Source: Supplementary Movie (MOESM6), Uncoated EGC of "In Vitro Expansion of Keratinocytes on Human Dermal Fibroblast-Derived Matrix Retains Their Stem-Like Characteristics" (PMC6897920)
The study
The authors grow primary human neonatal keratinocytes in defined serum-free, feeder-free medium on a cell-free matrix laid down by human dermal fibroblasts, on collagen I, or on uncoated surfaces, and compare adhesion, proliferation, differentiation, cell size and movement.

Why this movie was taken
It is one of six time-lapse videos comparing keratinocyte behaviour on the fibroblast matrix, collagen I or no coating, each on etched glass coverslips (EGC) or tissue culture plastic. Here the surface is EGC with no protein coating. Cells were seeded and left overnight to adhere before filming. Single panel, transmitted light (looks like phase contrast), no fluorescent marker; the methods give a 10x objective. One image every 15 min for about 2 days; the printed clock (hours:minutes) runs from 00:00 to 45:45. No scale bar is given.

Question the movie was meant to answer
On an uncoated surface, how do keratinocytes move, how are they arranged relative to one another, and do their movement and size change over time?

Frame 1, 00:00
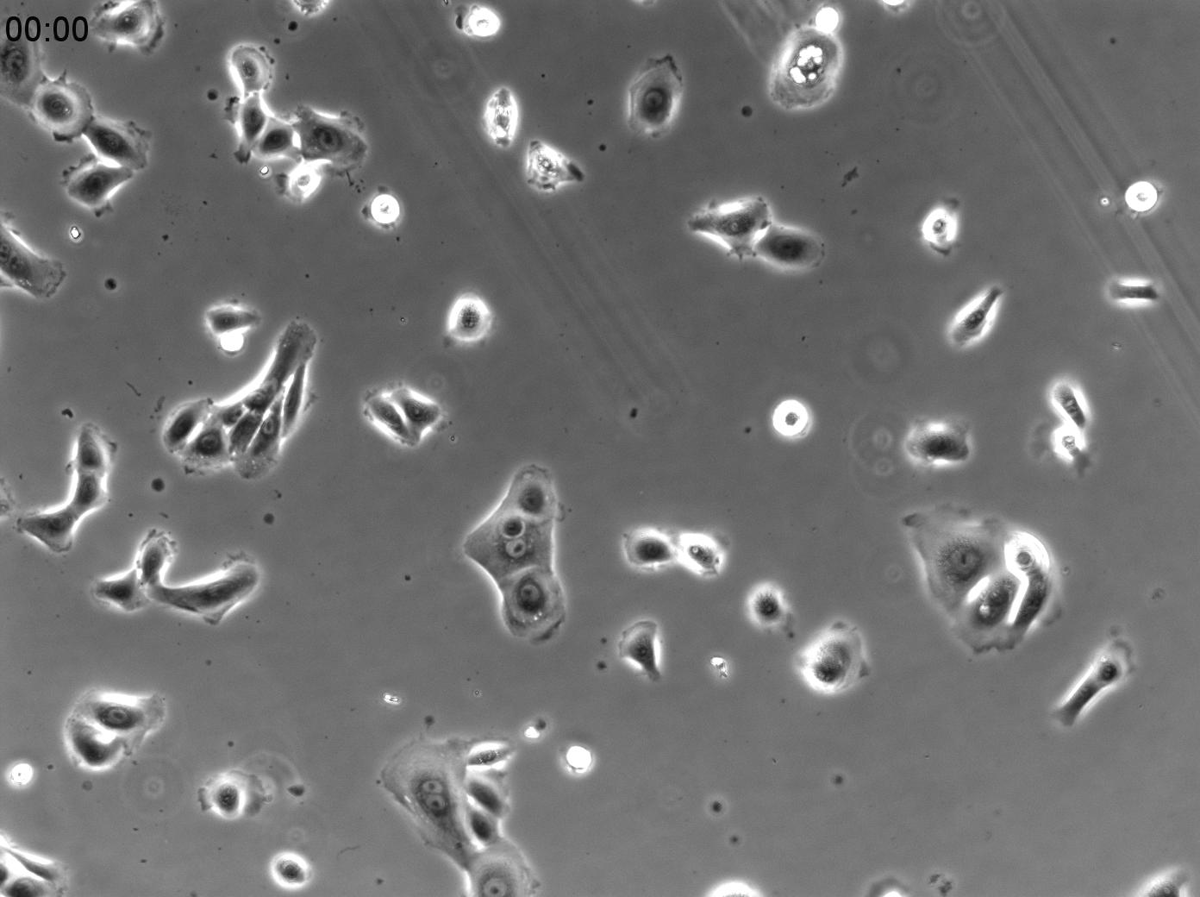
Primary human keratinocytes, the cells that renew the epidermis, are here trying to live on bare glass. In skin, basal keratinocytes grip laminin-rich basement membrane through integrins, chiefly α3β1 and α6β4, and crawl by pushing out actin-driven lamellipodia; cadherin junctions and desmosomes hold neighbours together. Glass offers no such ligands, so these cells probably depend on matrix they secrete themselves, notably laminin-332, as keratinocytes do in other cultures. The movie tests how far that supports spreading, migration and cell-cell association, and whether cells enlarge, which in keratinocytes often accompanies differentiation.

After a night of adhesion the population is sparse and uneven. Many cells have attached and polarised, with ruffled or fan-shaped edges and tapered rears, while others stay round and phase-bright, meaning they are tall and poorly spread; a single frame cannot say whether those are weakly attached, dividing or dying. Many cells already touch neighbours in pairs, chains and small clusters, either because they met after landing, divided, or were seeded as clumps. A few are very broad and thin, at least one apparently with two nuclei, beside much smaller cells, so size differences exist from the start and may reflect early differentiation or failed cytokinesis.

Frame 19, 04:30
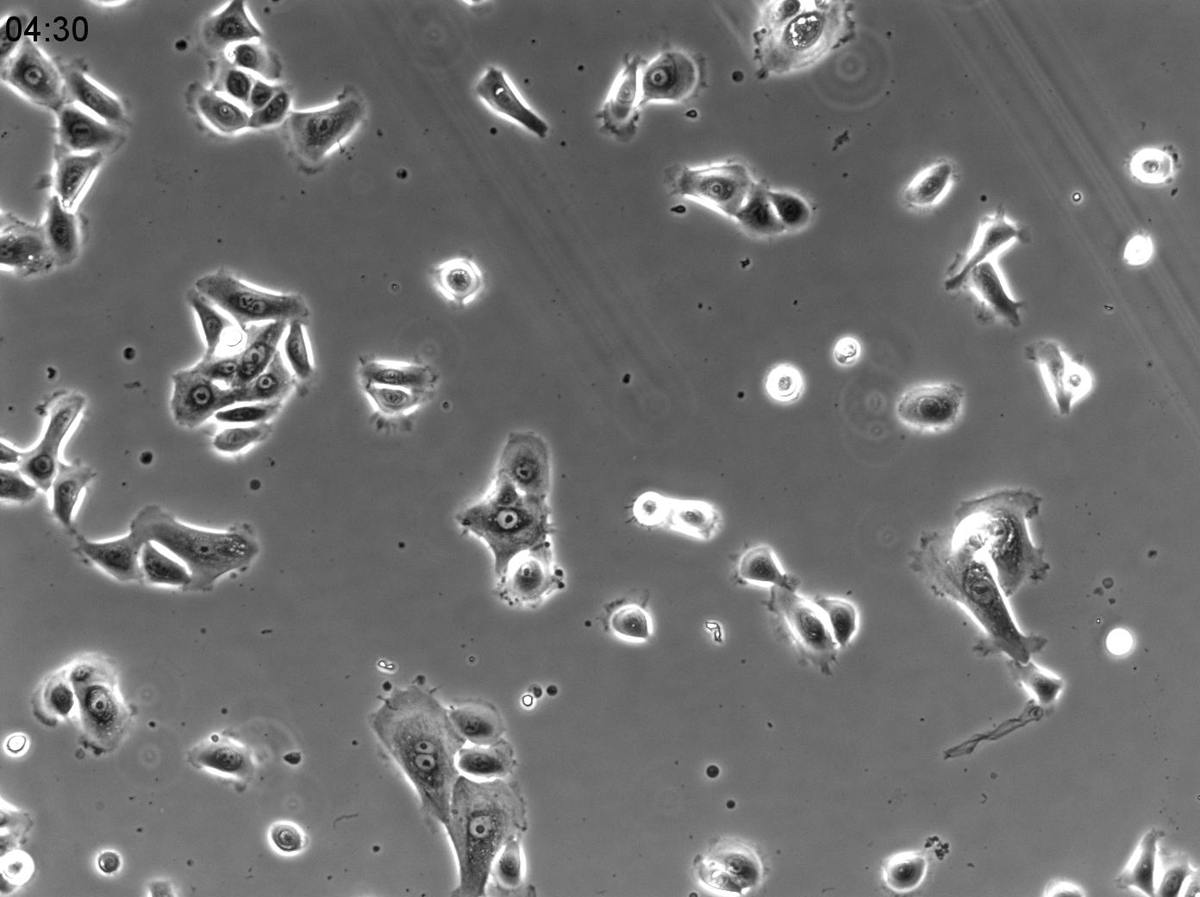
The keratinocytes are adhering dynamically, repeatedly spreading, retracting and turning, but most of them swap places locally instead of travelling far. Bare glass therefore supports protrusion; probably Rac-driven actin pushes the edges out while the sparse, self-secreted matrix gives contacts that turn over or slip easily.

Contacts largely persist while shapes change. In the large left-hand cluster the elongated cells shuffle into a more compact group, and smaller cells change position around the broad binucleate cell near the bottom edge. In the right-hand group, cells circle and overlap around a tall, bright partner before spreading again. New contacts form too: a small cell in the lower centre reaches a neighbour within about 90 minutes and stays attached.

At least one division is likely: in the upper-centre pair a cell rounds up near 02:15, and three cells lie together by 04:30. In contrast, one isolated cell stays round throughout, far longer than normal mitosis, so it is probably poorly attached or dying.

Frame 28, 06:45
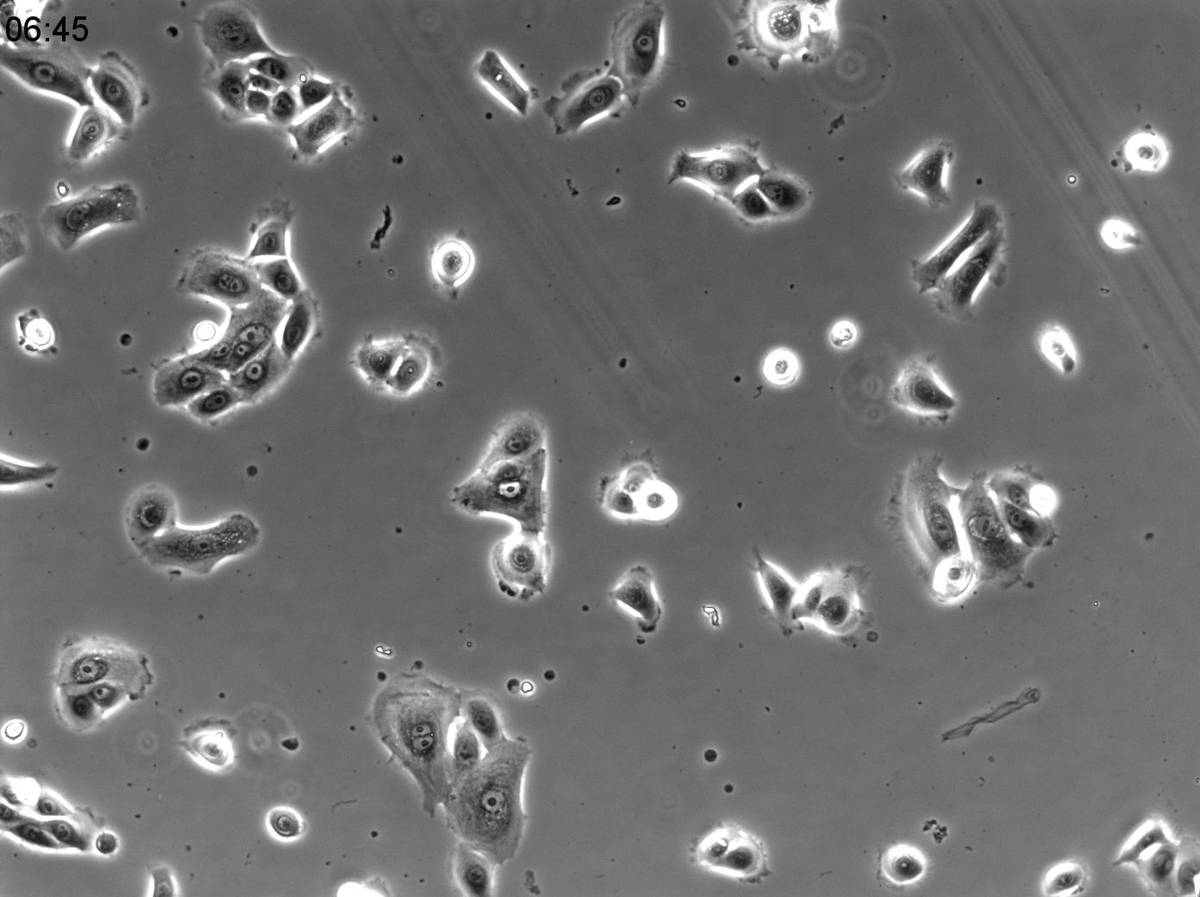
The keratinocytes are now travelling and exchanging partners, so their cohesion on bare glass looks reversible: cells gather readily but separate again. The right-hand group shows this best. Its two broad cells spread side by side by 05:00, and an elongated cell apparently leaves a bright partner to join them by 05:15. The small cell on the group's tail breaks away, meets a round, bright cell, and both seem to have joined the group by 06:00. The round cell is probably loosely attached and towed.

Elsewhere the left-edge chain breaks up. The lower-centre trio loses a cell by 06:00 and regains it by 06:45, so contacts persist less than I suggested earlier. Actomyosin pulling probably overcomes young cadherin junctions when the matrix grip on either side is uneven, though weak junctions alone could explain the losses.

Some cells divide meanwhile. In the central pair one cell is a sphere at 04:30–04:45 and two small cells lie there by 05:15, a clear case. In the upper-left cluster, a cell is rounded at 05:30–06:00 and extra small cells lie there by 06:30, probably another. The broad binucleate cell and its large neighbour barely relocate.

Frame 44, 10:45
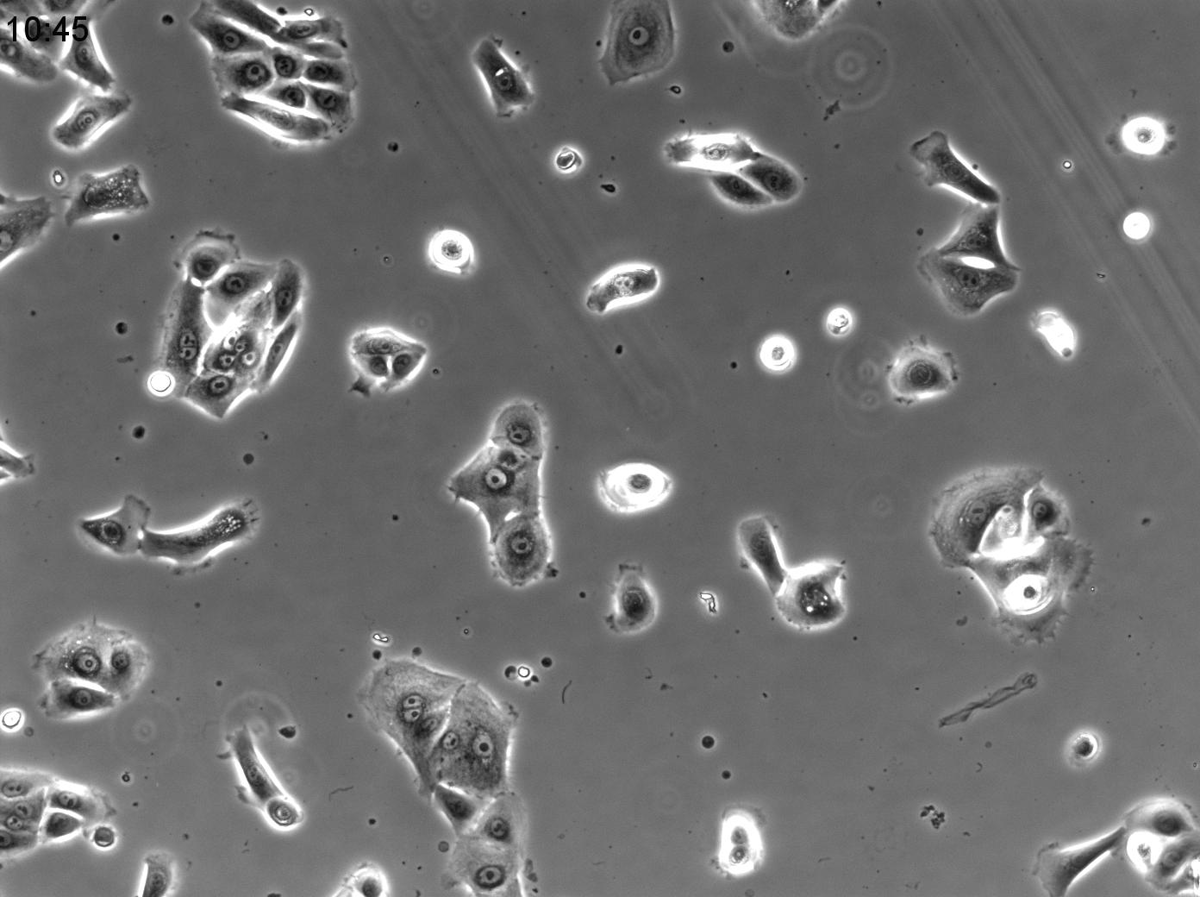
The keratinocytes now sort into two behaviours: a few fast solitary cells, and groups that stay together while rearranging. One narrow, bright cell apparently enters beside the upper-right pair by 08:45, leaves by 09:30 and by 10:45 has moved several cell lengths toward the centre. Its narrow, tall shape suggests light adhesion that releases easily, which may explain its speed. Another cell then joins that pair, making a chain of three.

The left-hand crescent closes into a compact island by 08:00 and stays together despite internal shuffling, so the larger groups hold better than my last note implied. The upper-left cluster's small cells spread within a tight patch, while the right-hand group's broad cells curl around tall partners. The central pair, now three cells, goes furthest: three separate nuclei lie side by side at 07:00–08:30, then the cells draw together from 08:45 into one tall, bright mass. Cadherin adhesion probably outweighs the weak grip on glass in these groups.

In the lower-centre group, a cell rounds at 09:30 but stays tethered and respreads by 10:00, more like retraction than division. The two very broad cells close up against each other but barely travel, and several isolated round cells still fail to spread.

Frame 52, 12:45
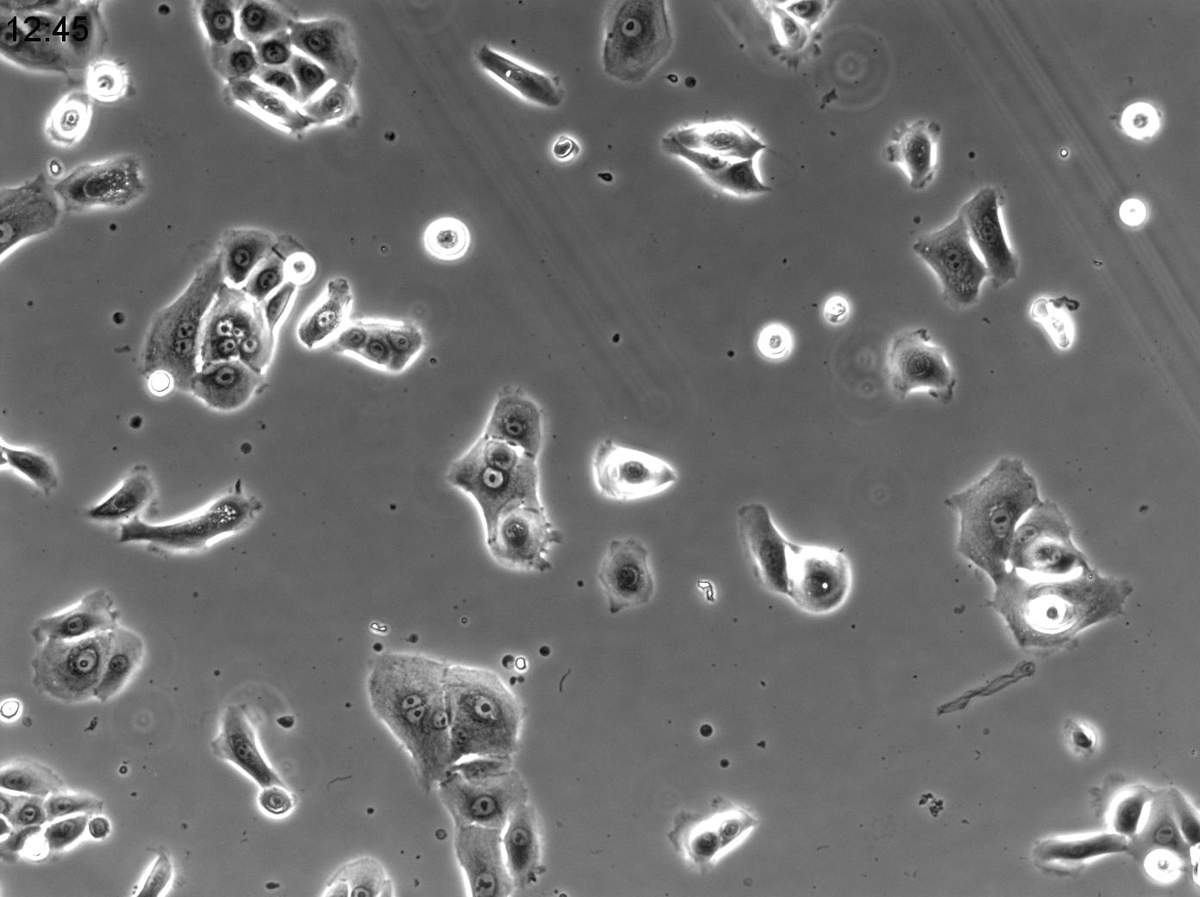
The keratinocytes show most clearly here that touching is not the same as adhering. The fast solitary cell meets the isolated round cell by 11:30, pauses against it until 12:00, then leaves and reaches the small cluster beside the left-hand island by 12:30. The round cell stays almost where it was, so brief contact neither captures the migrant nor tows its partner; probably too few cadherin bonds mature to resist the pull.

The small cluster itself reaches out and apparently touches the island at 12:00, then withdraws by 12:30, like exploratory lamellipodial probing. In the upper-right chain, the newly joined cell has retracted and separated by 11:30, while the original pair remains together.

At the island's edge, a cell that was spread and ruffling at 12:00 is a bright sphere by 12:30. That speed fits mitotic rounding, though detachment is possible until daughters appear. The broad cells in the lower-centre group still barely travel, consistent with large size accompanying low motility.

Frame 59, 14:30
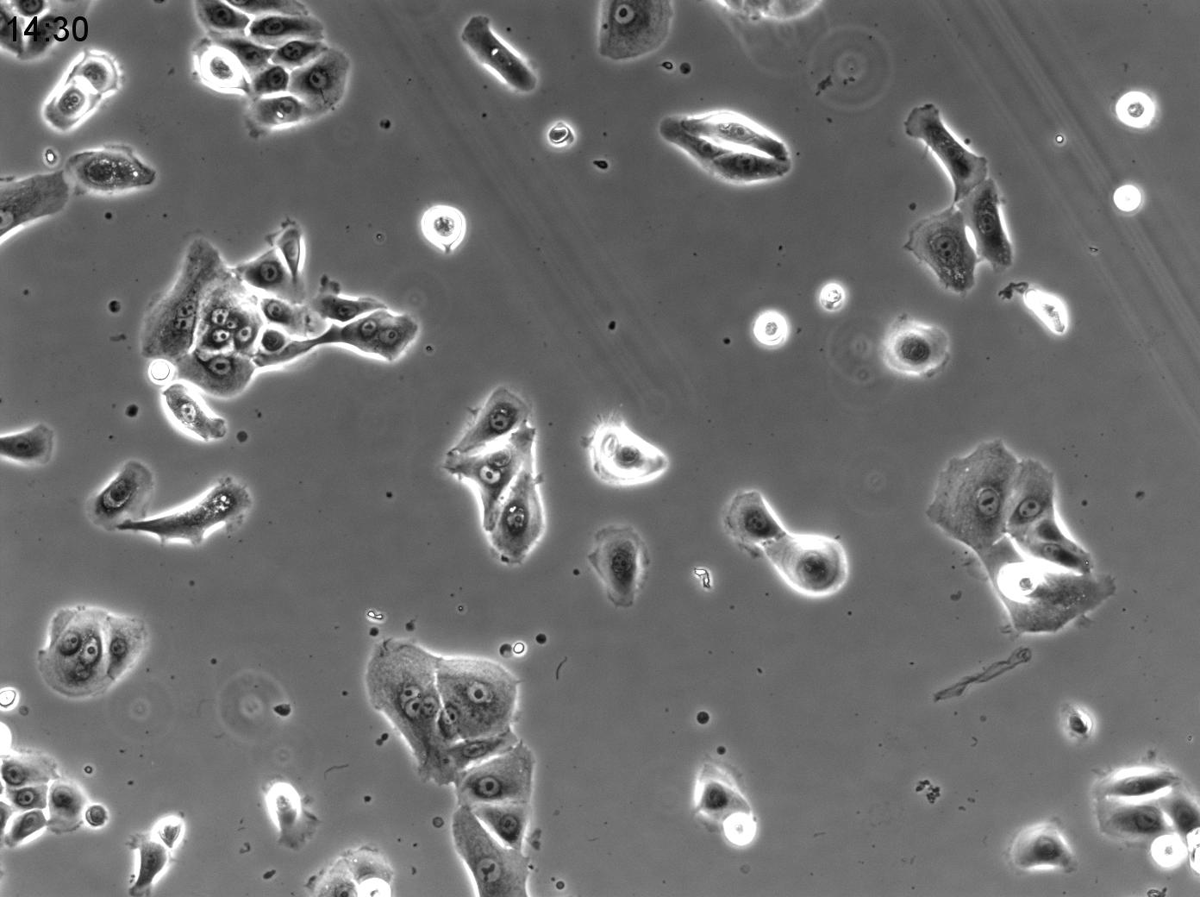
The island's edge now works as a track and a docking site at once, while the population as a whole quietens. Every 15 min the cells' outlines now change over about 13% of the covered area, half the 26% seen at 04:15–06:00. Cells are probably building grip: keratinocytes deposit laminin-332 on culture plates, and such deposited matrix restrains migration (PMC3341393). The fast solitary cell leaves the small cluster, contacts the island by 13:00, apparently slides down its margin and by 14:30 hangs from the lower end. It probably keeps using weak, rapidly replaced contacts.

The small cluster does the opposite. It reaches the island by 13:15 and stays joined through to 14:30, even as the bridge thins into drawn-out cell processes. That tapering suggests tension on cell contacts that still hold.

The bright sphere on the island's edge has respread by 14:15, leaving a narrow spindle cell nearby, but crowding hides whether there are two daughters, so mitosis remains probable rather than shown.

Elsewhere, the lost third cell rejoins the upper-right pair by 13:30, while an elongated cell leaves the lower-right group by 14:00. The central trio stretches and opens gaps between its cells, yet the very broad cells barely travel.

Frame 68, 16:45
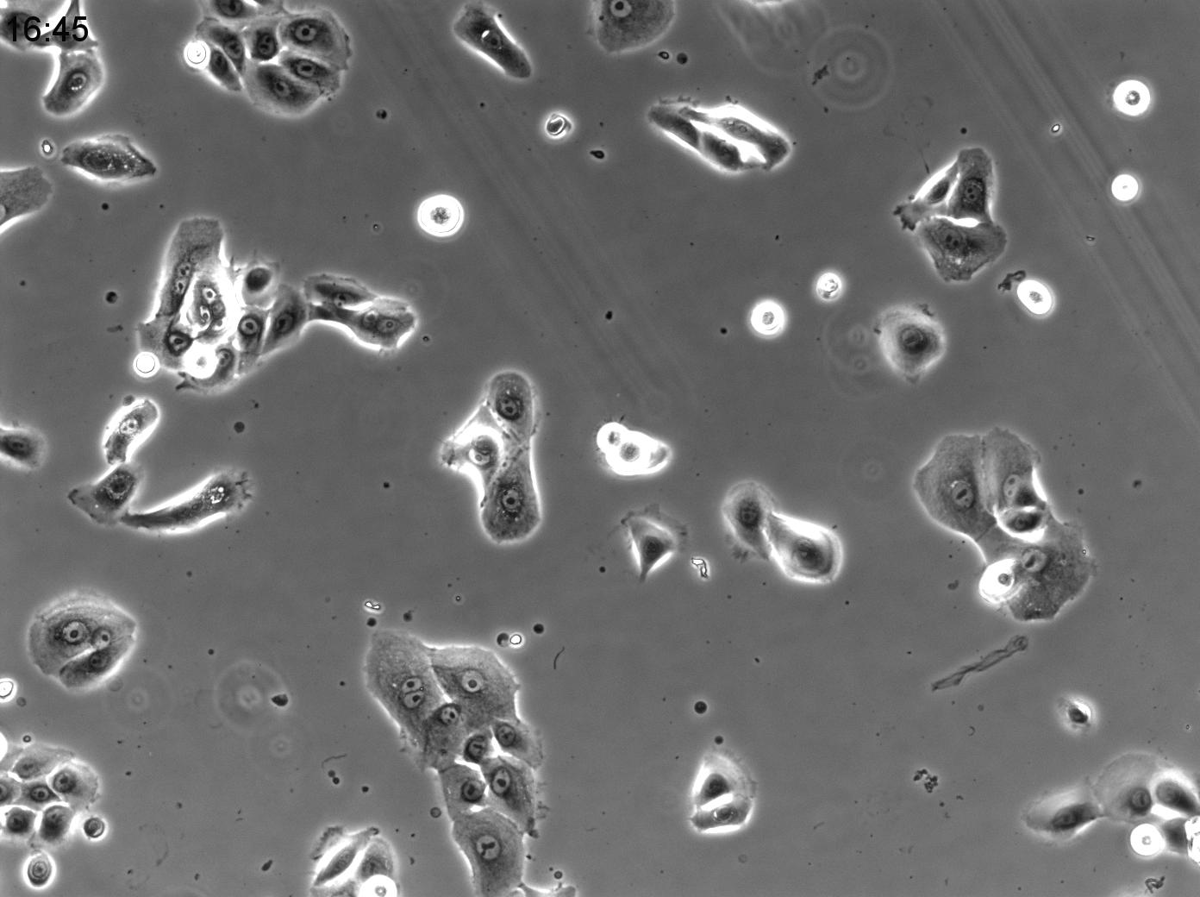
The keratinocytes are now filling in their groups: strays return, bridges thicken, and groups persist while the solitary cells remain mobile. In the upper-right trio one elongated cell thins its contact until 15:45, is free and compact by 16:00, and is back against its partners by 16:30. The cell that left the lower-right group touches it again by about 15:15. Such quick returns probably reflect limited wandering and re-contact; nothing here shows attraction.

The bridge to the left-hand island, which looked under tension, now holds cell bodies instead of thin processes, so that docking has lasted over three hours. The fast cell stays hooked to the island's lower end until 16:15, then reaches the pair beneath by 16:30.

A spread cell at the island's lower edge rounds up by 16:30, perhaps entering mitosis. In contrast, the round partner of the lower-centre-right cell, which was spread some hours earlier, lowers partly into a teardrop beside it, so tallness can be a reversible loss of spreading. The isolated spheres elsewhere stay round.

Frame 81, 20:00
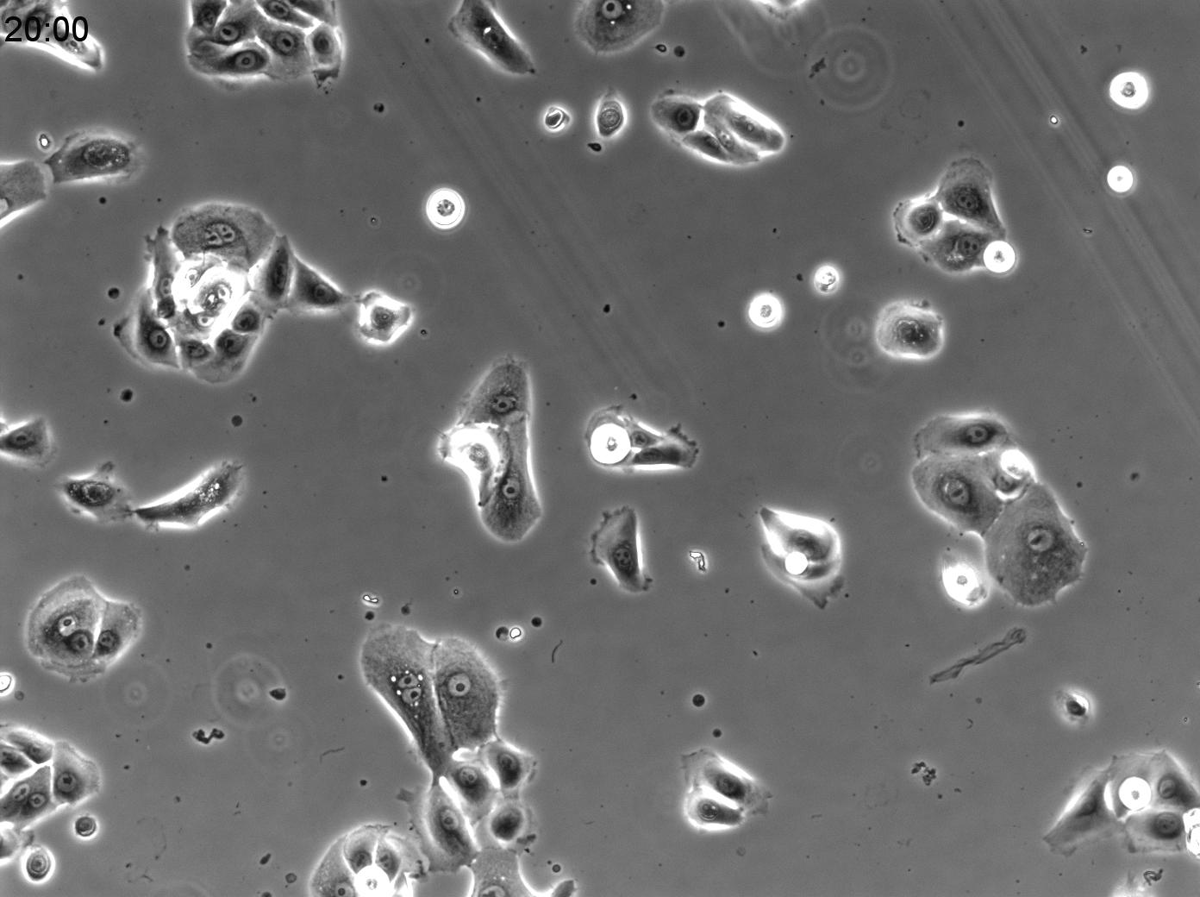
The keratinocytes divide here, and they keep trading partners. In the upper-centre trio a cell is a sphere at 18:00 and two small cells lie there by about 19:00; at the island's lower edge the cell that had rounded is a doublet by 17:00 and two small cells by 17:15. The central mass is a different case. Its tall cell stays rounded over flattened neighbours until 18:30, and by 19:00 two small cells with separate nuclei lie beside an attached sphere. Three cells had gathered into that mass, so it has probably unstacked and re-adhered; a division inside it cannot be excluded.

Contact also moves cells. The upper-right trio's narrow cell retracts by 17:15 without letting go and respreads, while the lower cell stretches to the nearby sphere. By 20:00 it has shortened and the sphere lies against the trio, probably pulled in by actomyosin contraction because it grips the glass weakly.

The island's bridge is drawn out again, its end cell compact and held by a thin process. The right-hand group's tall, bright partner has come away by 19:30 but stays close. The fast cell leaves its pair and apparently exits the field after 19:00. The broad binucleate cell stays put but gains phase-bright vesicles around its nuclei, possibly vacuoles or lipid linked to stress or differentiation.

